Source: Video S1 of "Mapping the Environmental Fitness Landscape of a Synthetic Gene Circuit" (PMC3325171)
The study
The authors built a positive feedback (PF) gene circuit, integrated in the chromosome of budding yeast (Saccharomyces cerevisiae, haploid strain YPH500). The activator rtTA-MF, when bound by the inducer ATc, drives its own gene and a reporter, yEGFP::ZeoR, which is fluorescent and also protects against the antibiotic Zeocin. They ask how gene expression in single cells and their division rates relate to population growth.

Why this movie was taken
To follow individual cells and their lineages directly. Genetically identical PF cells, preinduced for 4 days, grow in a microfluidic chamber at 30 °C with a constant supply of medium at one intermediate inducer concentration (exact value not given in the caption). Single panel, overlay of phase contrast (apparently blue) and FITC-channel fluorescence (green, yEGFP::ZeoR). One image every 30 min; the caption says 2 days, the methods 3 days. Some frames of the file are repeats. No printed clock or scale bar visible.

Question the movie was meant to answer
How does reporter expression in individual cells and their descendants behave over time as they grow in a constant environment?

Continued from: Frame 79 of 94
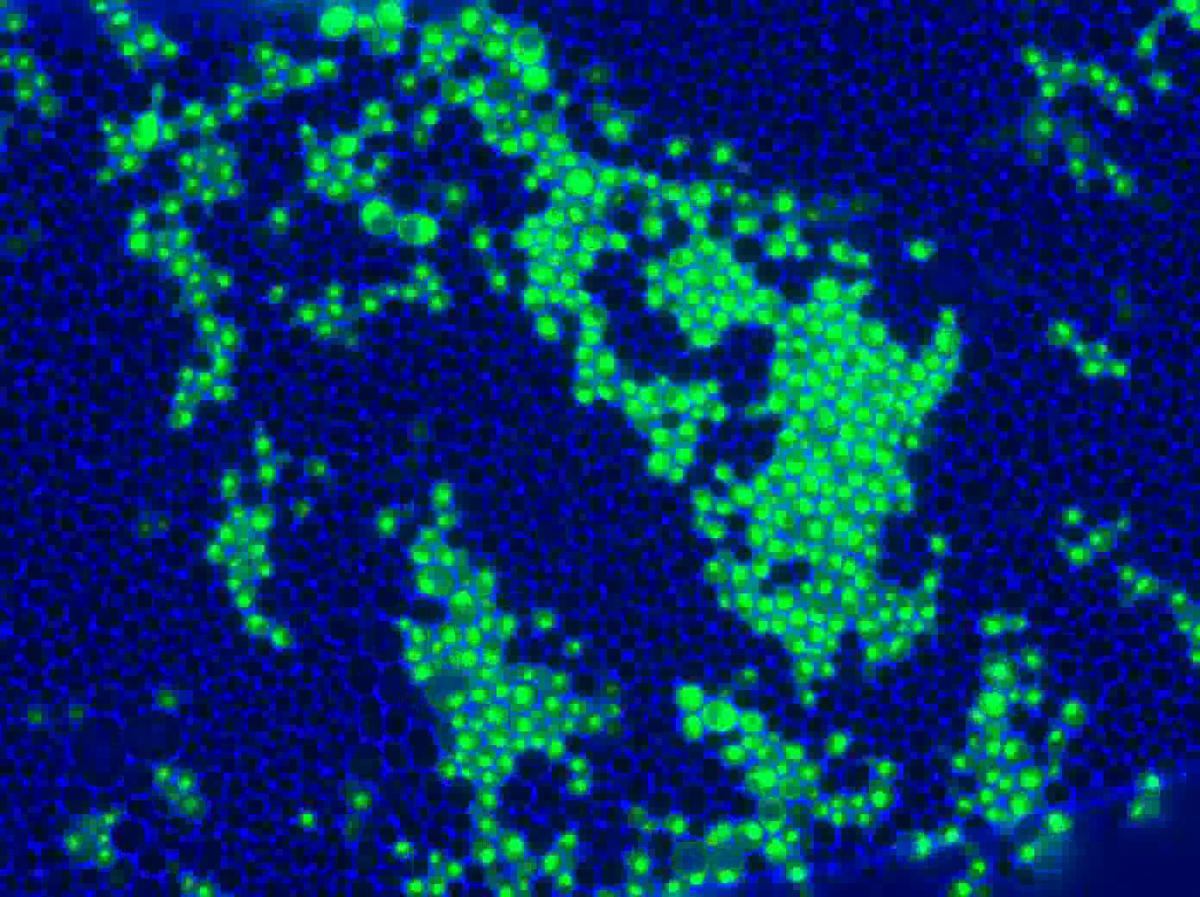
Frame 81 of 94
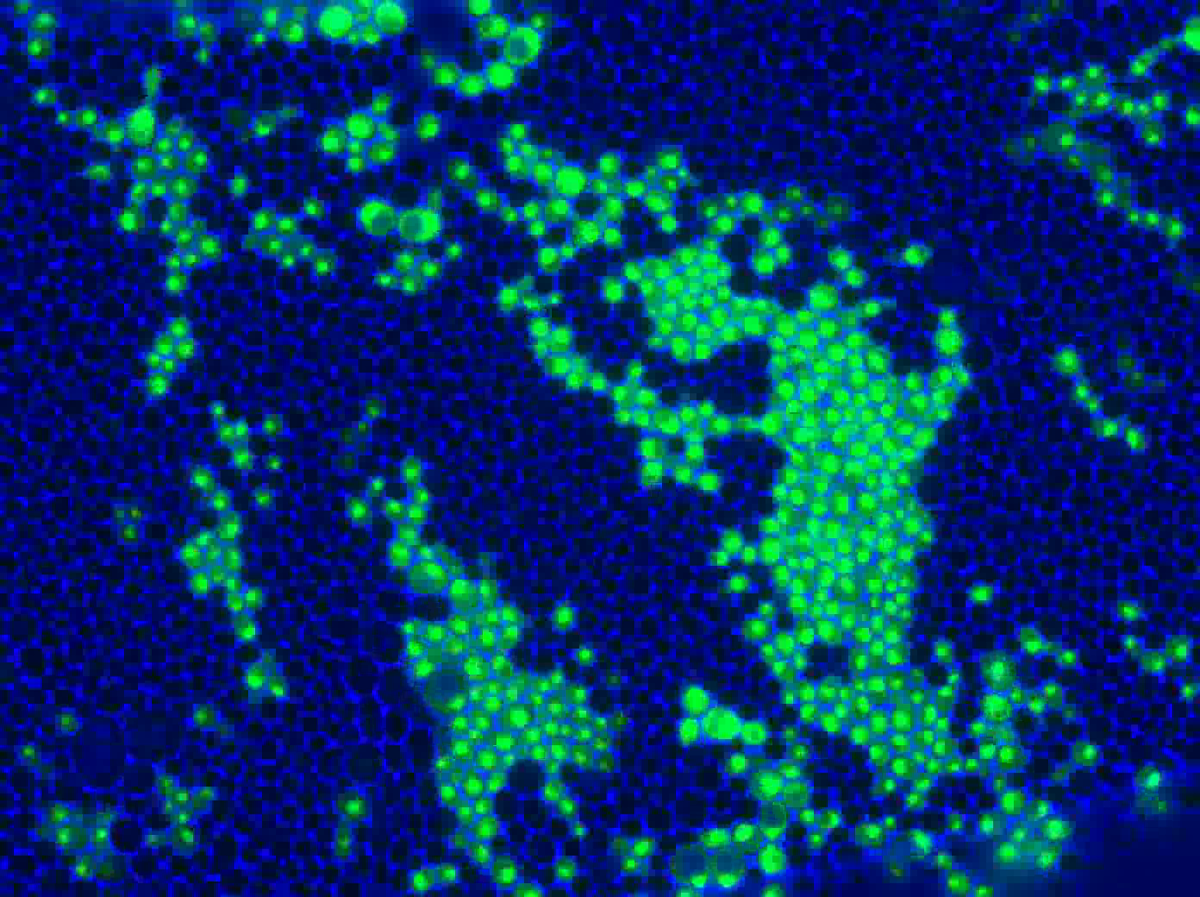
Flow in the packed sheet now tears the central ON column from the wall while pressing its lower end back onto the right-hand ON mass. The column's neck thins in the first half hour and then gives way: OFF cells fill the gap and loosen its upper body into scattered ON cells, which stay bright. Oversized ON cells at the wall hold their place as smaller neighbours move away. Lower down, a file one cell wide bridges to the mass and partly re-encloses the dark pocket, whose cells remain OFF.

The right-hand mass keeps stretching toward the open edge, its dented flank smooths out, and its tip meets the looser ON cells there. The dark slit inside rides along, still unactivated. Such rapid advance again points to transport, helped by division upstream. ON cells between the oversized pair and the edge thin out, probably carried off.

Faint cells in OFF territory shift without clearly brightening, so their feedback remains unresolved. I see no clear reversal.

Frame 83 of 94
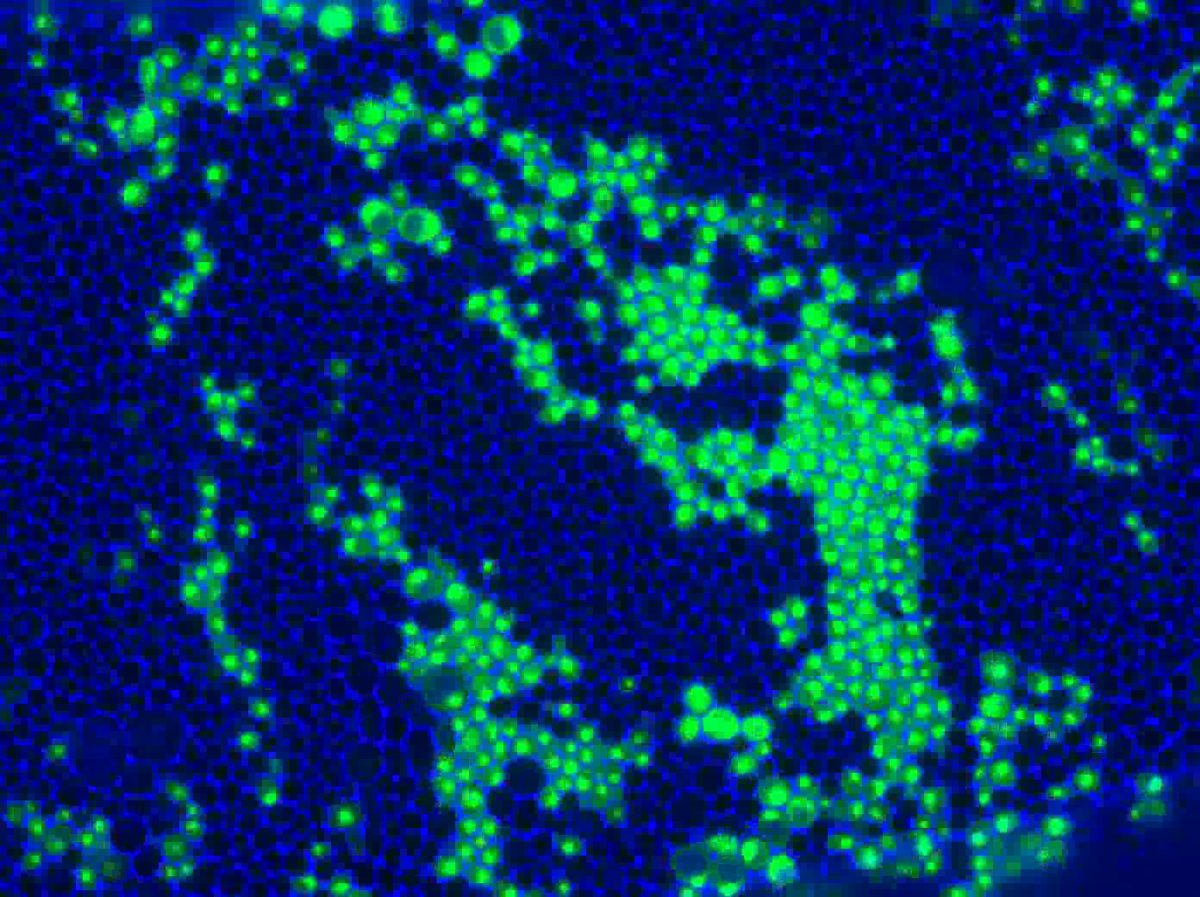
OFF cells pressing from both flanks now squeeze the right-hand ON mass into a narrow waist, nearly halving its middle width within an hour as its lower body streams toward the open edge. The narrowing continues through both half hours. In the second, a few ON cells are pinched off the left flank and the upper right arm separates. The dark slit has left the mass, probably carried out, while a single dark cell travels down inside it, still unactivated. ON cells remain bright throughout, so the shrinking patch reflects shear and outflow, not fading.

The one-cell-wide bridge above thickens into a broad contact as the lobe beneath it folds in, but the file breaks farther up, opening the OFF pocket again. Near the wall, upper-left ON cells are carried upward, and one cluster spreads toward the central column. The oversized ON cells beside the mass barely move. Dim cells at far left drift without clearly brightening, so activation there remains unresolved.

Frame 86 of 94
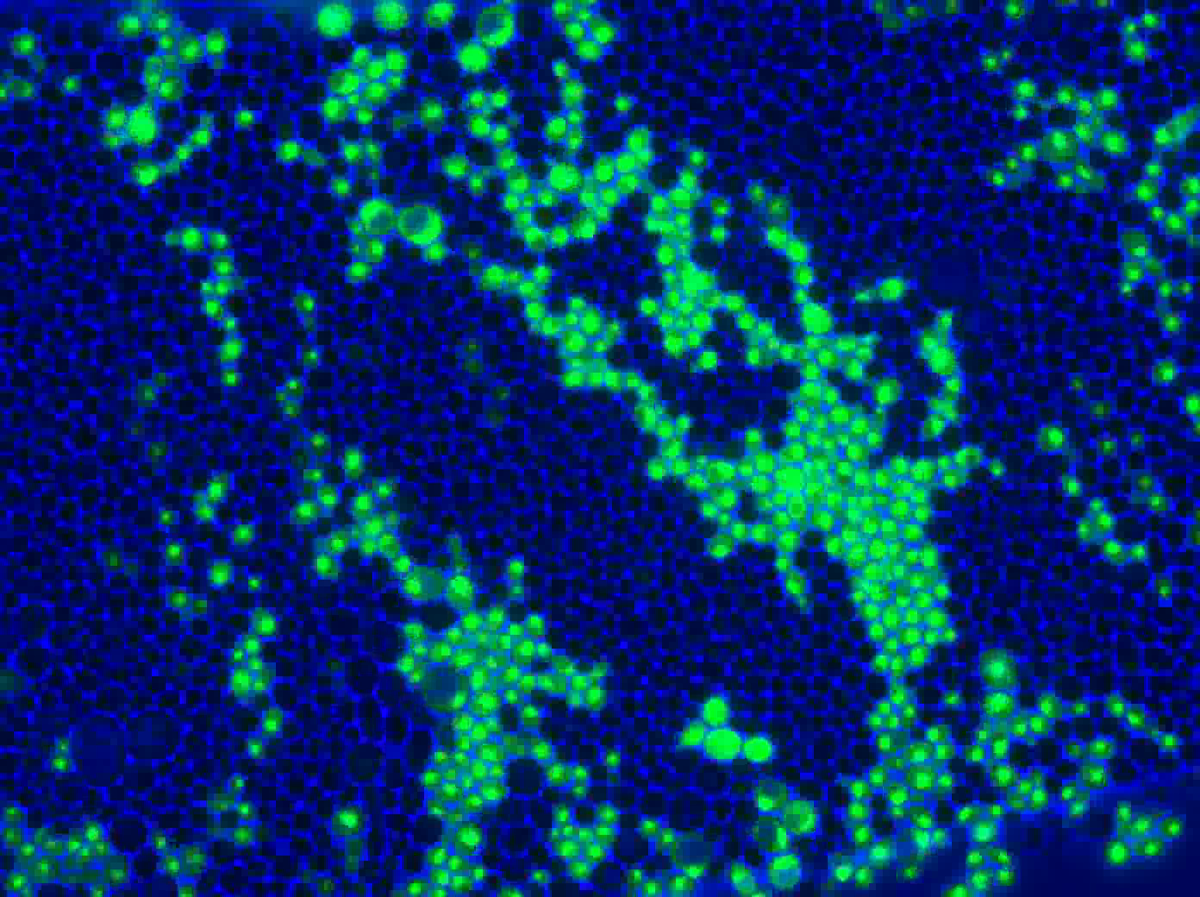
OFF cells now close in around the lower right-hand ON mass, and its lower body gives way. The waist narrows over the first hour while still reaching the open edge. In the last half hour the mass tapers to a wedge joined by a thin file to loose ON cells below. Such a loss is too quick and too clean for reporter dilution, so these cells were probably swept out or dispersed. The oversized ON group beside it hardly moves and stays bright as dark cells replace its smaller ON neighbours.

Higher up, flow rebuilds contacts: the broken file rejoins within half an hour and re-encloses the OFF pocket, while the central column is drawn upward and ON cells reach the upper edge again. The pocket stays dark.

Far left, the ON string splits into scattered bright cells. Above the lower-left ON patch, a few faint cells look brighter, consistent with slow activation, though flow makes their identity uncertain. I see no clear reversal.

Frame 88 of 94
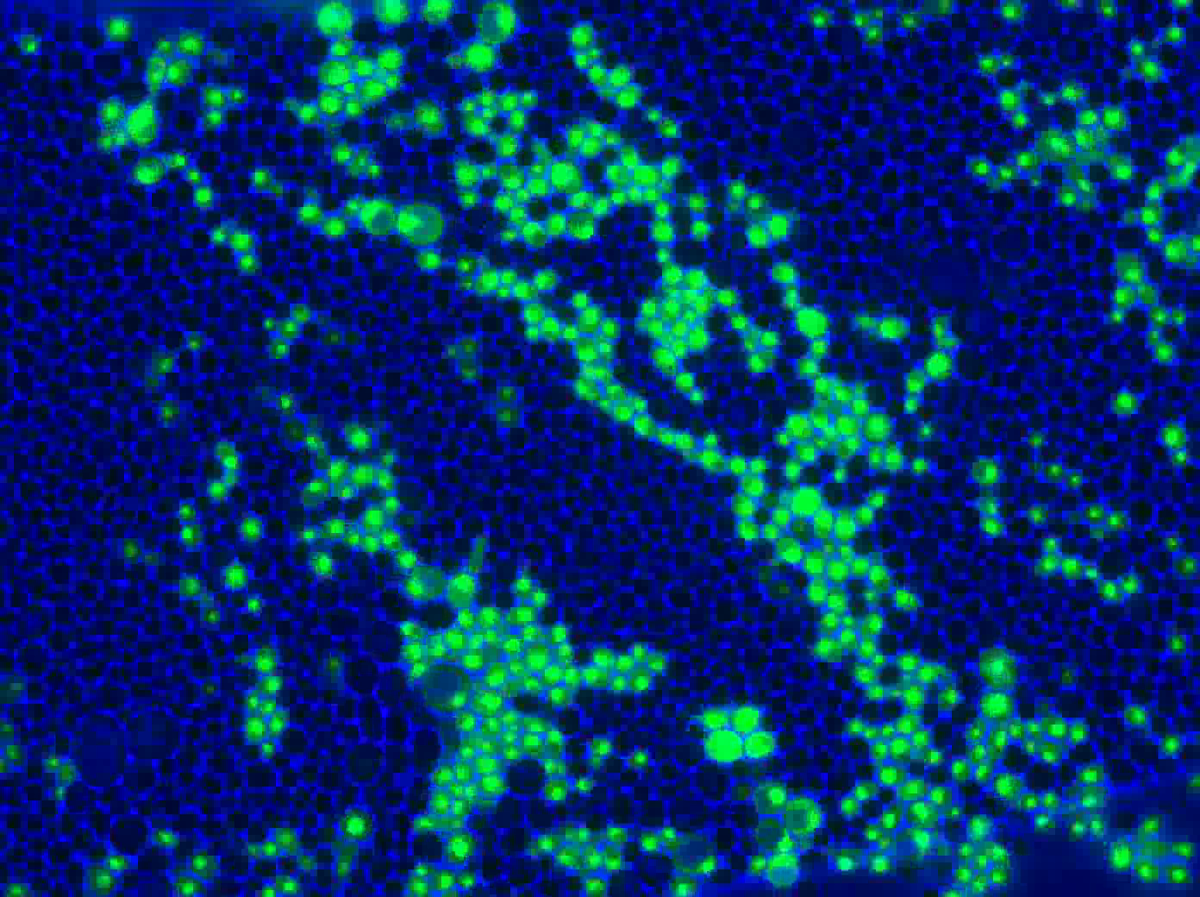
OFF cells now infiltrate the right-hand ON mass itself, turning its compact core into a loose chain a few cells wide. In the first half hour, they enter from its right flank while the lower body slides toward the open edge and briefly thickens the thin file there. In the second, dark cells spread through the middle, separating the top into a small cluster and leaving gaps among the rest. The remaining ON cells stay bright without a general dimming, so shear and outflow explain the loss better than reversal. Faster OFF division could add to the push, but flow hides its contribution.

The same flow draws the file on the pocket's left into a nearly single-cell line. Dark cells still bordered by ON cells stay OFF. The oversized bright group, unchanged at first, then rearranges into a tighter foursome, so even these slow-moving cells are not fixed.

Left of the pocket, isolated faint cells persist without clearly brightening, so their feedback has not visibly locked in.

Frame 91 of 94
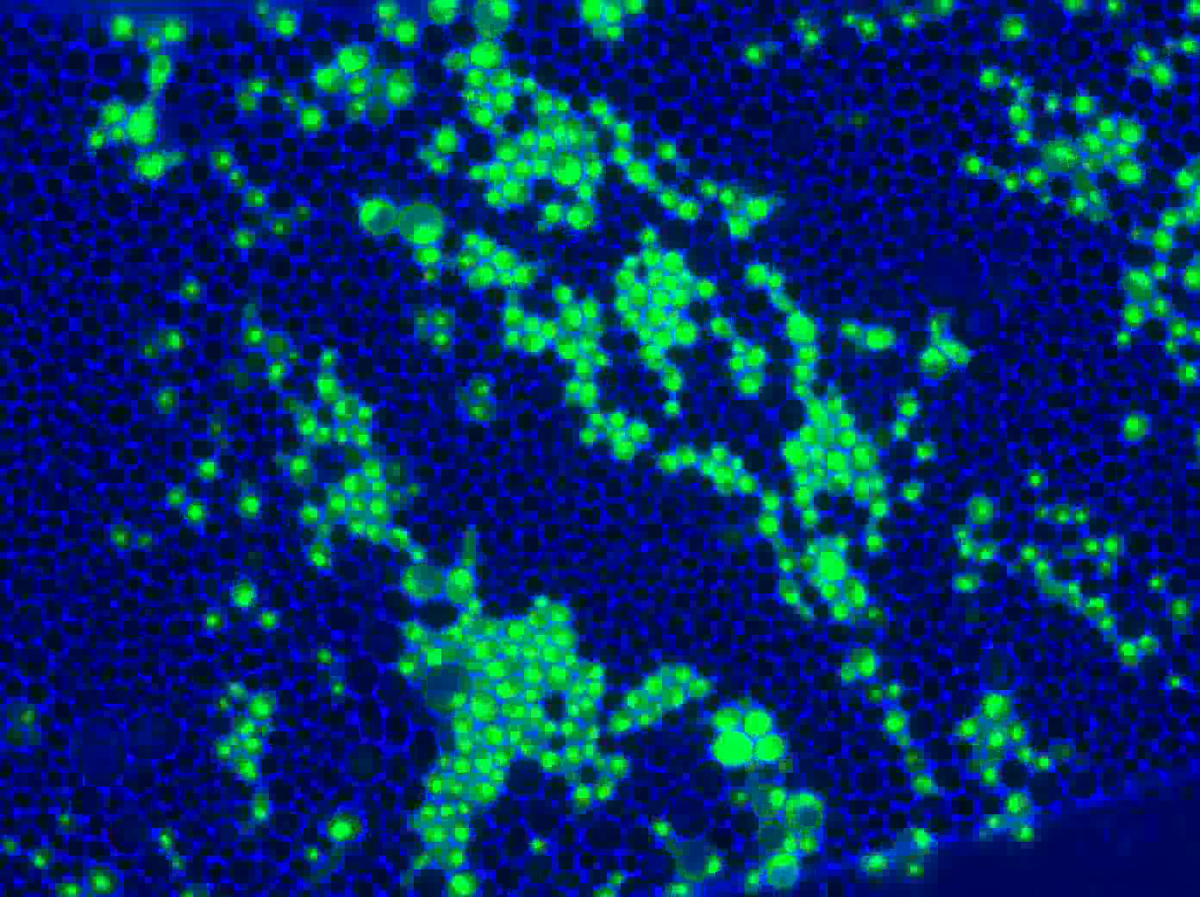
Outflow now carries away most of what linked the right-hand ON column to the open edge. Its lower body thins in the first half hour, becomes a broken file in the second, and ends as a few scattered bright cells among OFF cells. ON cells along the edge also disappear as the cell-free space there widens, so medium flow is probably stripping off the outermost cells. The survivors stay bright, again arguing against reversal.

Upstream, ON cells do not simply lose ground. The lower-left ON mass fills several of its dark gaps and becomes denser, probably through division and compression together, even as its right arm pinches off. The upper central group and the core of the right-hand mass also tighten, while dark cells separate the central group from the lobe below it and break the pocket's left file. OFF cells beside them stay dark.

Faint cells left of the pocket persist, perhaps slightly brighter, so feedback there remains slow or unresolved.

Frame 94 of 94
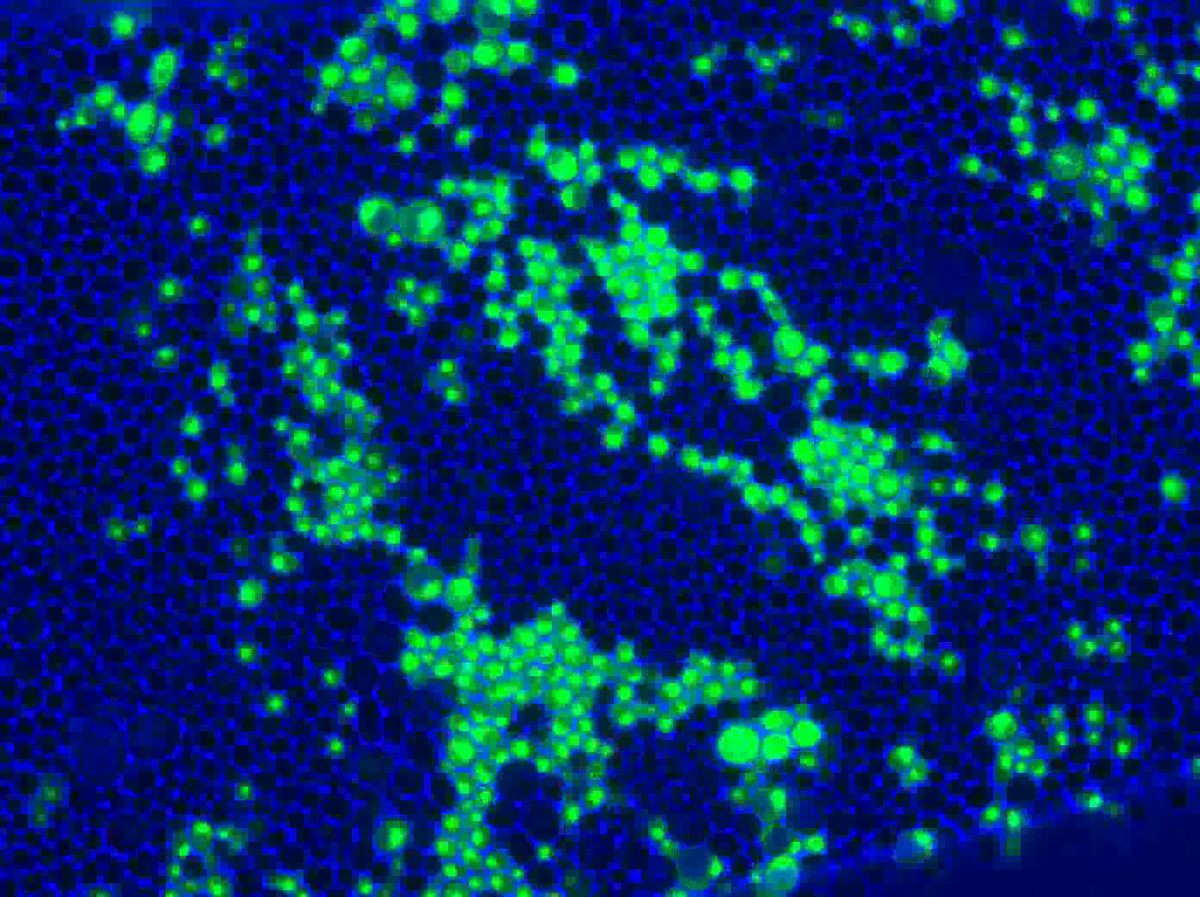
Outflow at the upper edge now takes apart the central ON group. It slides upward in the first half hour, pulls into two parts in the second, and by the last the upper part has mostly left the field, leaving a small cluster around one large bright cell. The lobe below stretches up and nearly meets it. Such an abrupt loss, without general dimming, is export rather than reversal. The right-hand mass shifts toward the open edge, while OFF cells loosen the lower-left ON mass, undoing part of its recent densification. Its right arm reconnects through a loose chain. The oversized foursome is drawn into a row, still bright.

Left of the OFF pocket, one faint cluster looks slightly brighter, but complete activation is not established.

The movie ends with both states coexisting in one constant environment. ON cells passed their state to descendants, some OFF lineages activated, and I saw no clear reversal; the one abrupt loss of reporter, in a mother and daughter, looked like damage. ON cells fell from about 28% of the field at confluence to about 15%, while those that remained stayed as bright. A growth cost of activation remains plausible, but immigration and outflow prevent measuring it from patch areas.

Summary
When ATc-bound rtTA drives its own gene and yEGFP::ZeoR, a cell above threshold can keep replacing what growth dilutes, and its buds inherit the activator. Times assume 30 min per frame. At 0 h, isolated founders are either ON or undetectable. Two OFF founders' lineages switch ON at about 1 h and 4.5 h (frames 3 and 10), and by about 14 h (frame 29) ON founders have bright descendants. By about 20 h (frame 41), a dim group inside an OFF colony has brightened and enlarged, consistent with the loop locking in. Colonies approach confluence at about 29.5 h (frame 60). From about 31 h, growth pressure and outflow shear ON families apart (frames 63–94). Dark cells beside ON neighbours mostly stay dark and dispersed ON cells stay bright, so state travels with the cell. Both states coexist at about 46.5 h, with ON cells covering about 15% of the field against 28% at confluence, through some mixture of outflow and possibly faster OFF division.

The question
The movie answers this partly. It clearly shows two coexisting expression states in one environment and strong short-term inheritance of ON: frames 1–29 show founders with bright attached descendants. OFF is also heritable but leaky, with activation clearest in frames 1–41. I saw no clear ON-to-OFF reversal: one mother and daughter lost their reporter abruptly, probably through damage (frames 30–31). Dim cells could be activating or diluting their reporter, so reversal is not excluded. After confluence (frames 60–94), flow and coarse sampling prevent reliable lineage tracking, switching rates and long-term memory estimates. Early on, ON founders budded about every 2–2.5 h and OFF founders every 1.5–2 h, which suggests slower ON division, as known for this circuit from rtTA toxicity [PMC4562500]. Founders are too few to measure it, and colony counts (4–14 against about 30) exaggerate it because several ON daughters left.

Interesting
1. Adjacent OFF cells activate in groups (frames 29–41). A shared ancestor may have passed on near-threshold rtTA before the reporter became visible. Moderately sure; immigration complicates kinship. Test by imaging tagged rtTA every few minutes in single-lineage traps and comparing sisters with unrelated neighbours.

2. Two neighbouring OFF cells in the right-hand colony swell from ordinary size at about frame 36 to roughly twice the diameter by the end, with no obvious bud; other giants, including very bright ON cells, persist among small neighbours. They could be arrested, aged or polyploid cells wedged under the ceiling. Confident they enlarge, unsure why. Test with bud-scar staining, DNA staining and budding counts in a taller chamber.

3. An ON mother and daughter lose nearly all reporter within 30 min (frames 30–31). The mother rebuilds it over the next 10 h or so, while the daughter stays dark. Leakage through a damaged membrane fits; replacement by incoming cells is less likely. Fairly sure it is not dilution. Test with a viability dye and a second, untagged marker, imaged every few minutes.

4. Reporter gathers in one round spot per cell, absent from young buds until they enlarge (frames 1–18). This is probably the nucleus, since a Ble-GFP fusion is nuclear in an alga [PMC3427385]. Moderately sure. Test with nuclear and vacuolar markers, and yEGFP without ZeoR.

